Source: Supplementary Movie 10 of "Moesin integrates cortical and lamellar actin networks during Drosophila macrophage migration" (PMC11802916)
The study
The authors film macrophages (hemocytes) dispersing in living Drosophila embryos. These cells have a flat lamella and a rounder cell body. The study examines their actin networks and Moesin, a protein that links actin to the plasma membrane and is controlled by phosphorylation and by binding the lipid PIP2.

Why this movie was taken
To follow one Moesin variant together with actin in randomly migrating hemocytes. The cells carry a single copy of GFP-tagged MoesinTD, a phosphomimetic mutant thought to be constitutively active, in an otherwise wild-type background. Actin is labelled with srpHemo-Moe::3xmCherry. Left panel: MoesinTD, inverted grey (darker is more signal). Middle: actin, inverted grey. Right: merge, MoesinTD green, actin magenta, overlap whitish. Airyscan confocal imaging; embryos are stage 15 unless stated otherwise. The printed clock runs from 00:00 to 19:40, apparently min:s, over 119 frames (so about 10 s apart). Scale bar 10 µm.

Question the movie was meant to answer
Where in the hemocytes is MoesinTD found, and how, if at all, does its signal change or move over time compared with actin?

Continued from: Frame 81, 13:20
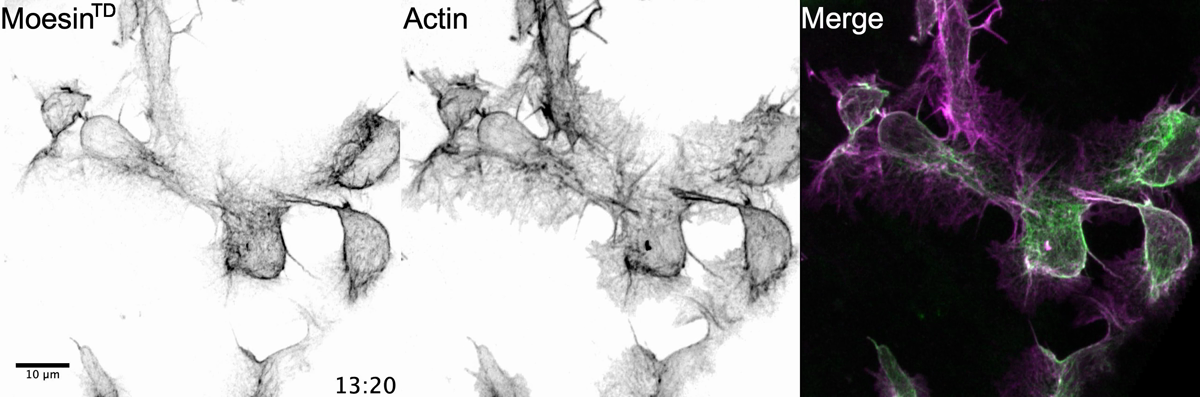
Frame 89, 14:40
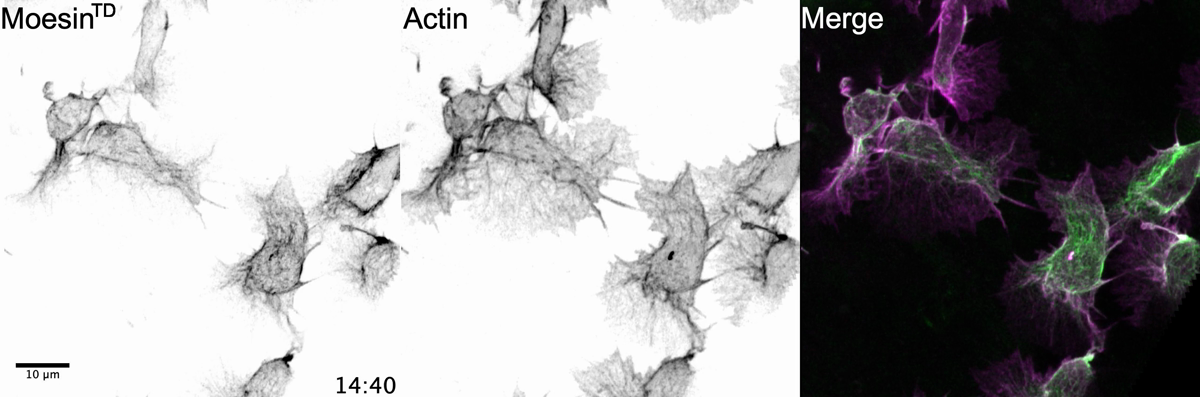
The hemocytes break two long links, and MoesinTD stays with the recoiling cortex rather than the spreading sheets. The lower right-hand body rounds beneath its bundle by 13:50, with both markers capping the anchor, probably a local contraction. The bundle then thins, and by 14:40 its far end is free and knobbed. The cap has shrunk to a MoesinTD-rich stump while a fan spreads around the cell.

The central cell and the upper-left pair's lower cell part between 14:10 and 14:30, leaving straight spikes across the gap. MoesinTD remains in the latter's tapering fibres, and in its lower fan the faint MoesinTD texture is carried back with actin at about 5-6 µm/min. The central body stretches toward the lost contact, carrying its MoesinTD mesh along, while its thickened lower rim loosens into patches.

The cell below briefly meets the central cell through a curved actin arm. As that arm collapses to a thread, MoesinTD condenses at its base by 14:30. In the pale cell above the pair, actin gathers at the base of the column by 13:50-14:10 and MoesinTD condenses there too, so this cell does recruit the linker. The upper right cell's buckled loops realign into cables, so their disorder was reversible.

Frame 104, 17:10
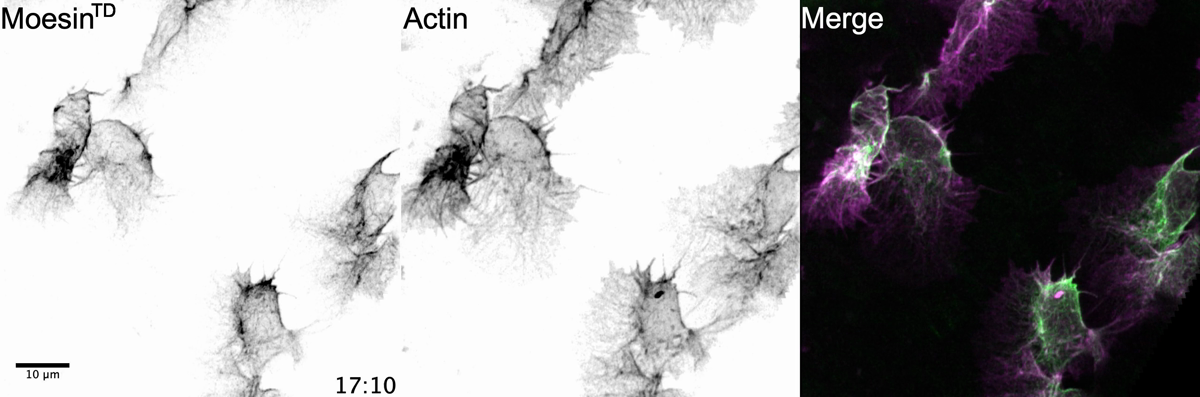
The hemocytes reel in the ends freed by their broken links, and MoesinTD condenses at these retracting poles. In the central cell MoesinTD first pulses across the middle of the body, gathering within about 30 s to a peak at 15:10 and dispersing by 15:40 with little change in actin, so cortex thickness alone does not account for it. The cell's stretched upper end frays into spikes by 15:30, hooks back, and by 16:20-16:40 has collapsed into a dense cap of both markers, which flattens along the spiky rear edge by 17:10. Cortical contraction gathering slack membrane is likely, though thickening adds signal.

The lower right-hand cell's knobbed arm curls in by about 15:30. Linear strands carrying MoesinTD form where its lamella meets the upper right cell's around 16:00, and the dense cap fades.

In the upper-left pair, the lower cell draws its tapering fibres into a rounder body, while MoesinTD outlines a smooth cortex with a patch at its new trailing pole and its actin fan stays comparatively poor in it. The upper cell builds a dense tangle at its lamella base from about 15:30, in which MoesinTD and actin rise together at a nearly constant ratio. Here compacting actin carries the linker with it.

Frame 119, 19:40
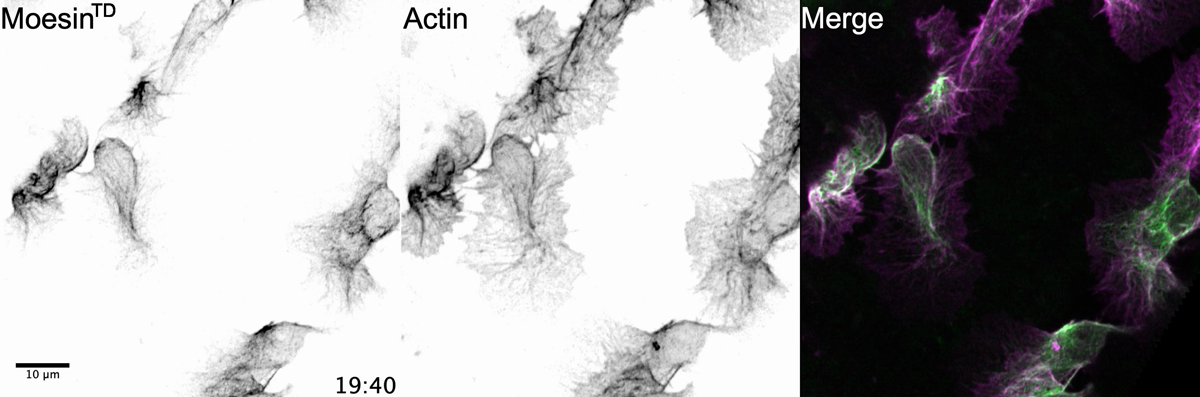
The hemocytes end by rebuilding polarity, and MoesinTD leaves cortex that turns protrusive. In the upper-left pair's lower cell, the trailing-pole patch fades by about 17:40-17:50. By 19:20 that spiky flank has spread an actin fan poor in MoesinTD, while the body becomes a teardrop with MoesinTD fibres converging into its neck. The upper cell's dense tangle lasts until about 18:50, then opens into loops and a small distal focus as the two bodies part, so even this strong, probably contractile accumulation is temporary.

In the pale cell above, the tail reaching the pair kinks, straightens by 18:50, then shortens, consistent with tension followed by release. MoesinTD is concentrated there from the start of this interval and keeps rising, from about 0.9 to 1.2 of the actin signal, while on the rest of that cell it stays below 0.4. The central cell's cap disperses early, and a smooth rear rim later replaces it. The upper right cell's cable breaks into mesh as its body rounds, and in the lamellae beside it both markers flow inward at about 3 µm/min.

Across the movie, MoesinTD keeps to body, rear and linear cortex, continually redistributing. A phosphomimetic state therefore does not fix its location; flow carries lamellar MoesinTD toward the body, but whether flow or membrane lipids restrict it is not shown.

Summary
Hemocytes move by spreading thin actin lamellae while their cell-body cortex contracts and retracts. Moesin links that cortex to the membrane, and MoesinTD mimics its phosphorylated state. At 00:00 MoesinTD lines bodies, body-lamella boundaries and rear fibres, but fades in actin-rich lamellae. In those lamellae actin flows toward the body at about 3-6 µm/min, and the faint MoesinTD texture drifts inward with it (02:10-04:50, 06:30-07:20, 13:20-14:10, 16:30-18:50); freely moving hemocytes elsewhere average 3.2 µm/min (PMC4398973). As cells part and re-polarise (02:10-03:00), MoesinTD gathers into bands at lamella bases. Around the bodies it pulses: radiating foci, caps and tangles form and mostly loosen within tens of seconds to a few minutes (about 03:40-04:30, 08:20-10:50, 14:50-15:40, 15:30-19:20), probably through local contraction. Where neighbours meet, straight actin bundles form and later break (07:30-08:10, 10:20-12:00, 13:10-14:40), and MoesinTD runs along many of them as thin streaks. Some freed ends bend, shorten or carry knobs, suggesting lost tension, and retracting poles often gain MoesinTD (15:30-17:10). By 19:40 the cells have rebuilt polarity, yet their broad actin fans remain poor in MoesinTD.

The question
The movie answers this partly: clearly for location and dynamics, but not for cause. MoesinTD favours the body cortex, lamella base, retracting poles and linear bundles, and is sparse in outer lamellae (00:00, 03:00, 07:10, 19:40); in the central cell its signal relative to actin is several-fold lower in the lamella than over the body. It moves in two ways: inward with lamellar actin flow, and in transient pulses around the body. It often condenses with actin but does not simply copy it: it outweighs actin in parallel fibres (06:00-07:10), outlasts actin foci (09:00, 10:40), and pulses across the central body at 15:10 while actin hardly changes. The phosphomimetic state therefore does not fix its place. In the paper's companion movies wild-type Moesin also rings the body, while two copies of MoesinTD bring more membrane-proximal actin into the lamella, so dose may matter. Body thickness complicates intensity, and without a PIP2 marker, a membrane marker or perturbed flow in these cells, the movie cannot show whether inward flow, lipids or another anchor restricts the linker.

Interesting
First, the central cell's body carries a compact spot of about 1.5 µm, rich in the actin reporter and weaker in MoesinTD, that can be followed to 19:40. It could be a phagosome or lysosome; mCherry survives acid better than GFP, so its excess may not mean actin. Confidence is low; LysoTracker, a corpse marker and an independent actin probe would test this.

Second, links between cells leave bending or knobbed stumps when they break (10:20, 12:00, 14:40), suggesting cells pull on one another. Confidence is moderate; tension across colliding hemocytes has been shown elsewhere by laser cutting (PMC4398973), and the same test with and without myosin inhibition would show whether MoesinTD follows tension.

Third, cells differ about fivefold in MoesinTD relative to actin at 13:50, probably through expression, yet even the palest cell concentrates it in its retracting tail (17:10-19:40), where it comes to exceed actin while the rest of that cell stays low. Recruitment is therefore local as well as dose-dependent. Confidence is moderate for the pattern and low for the cause; imaging a PIP2 sensor and myosin, FRAP of MoesinTD, and a variant unable to bind PIP2 would help.

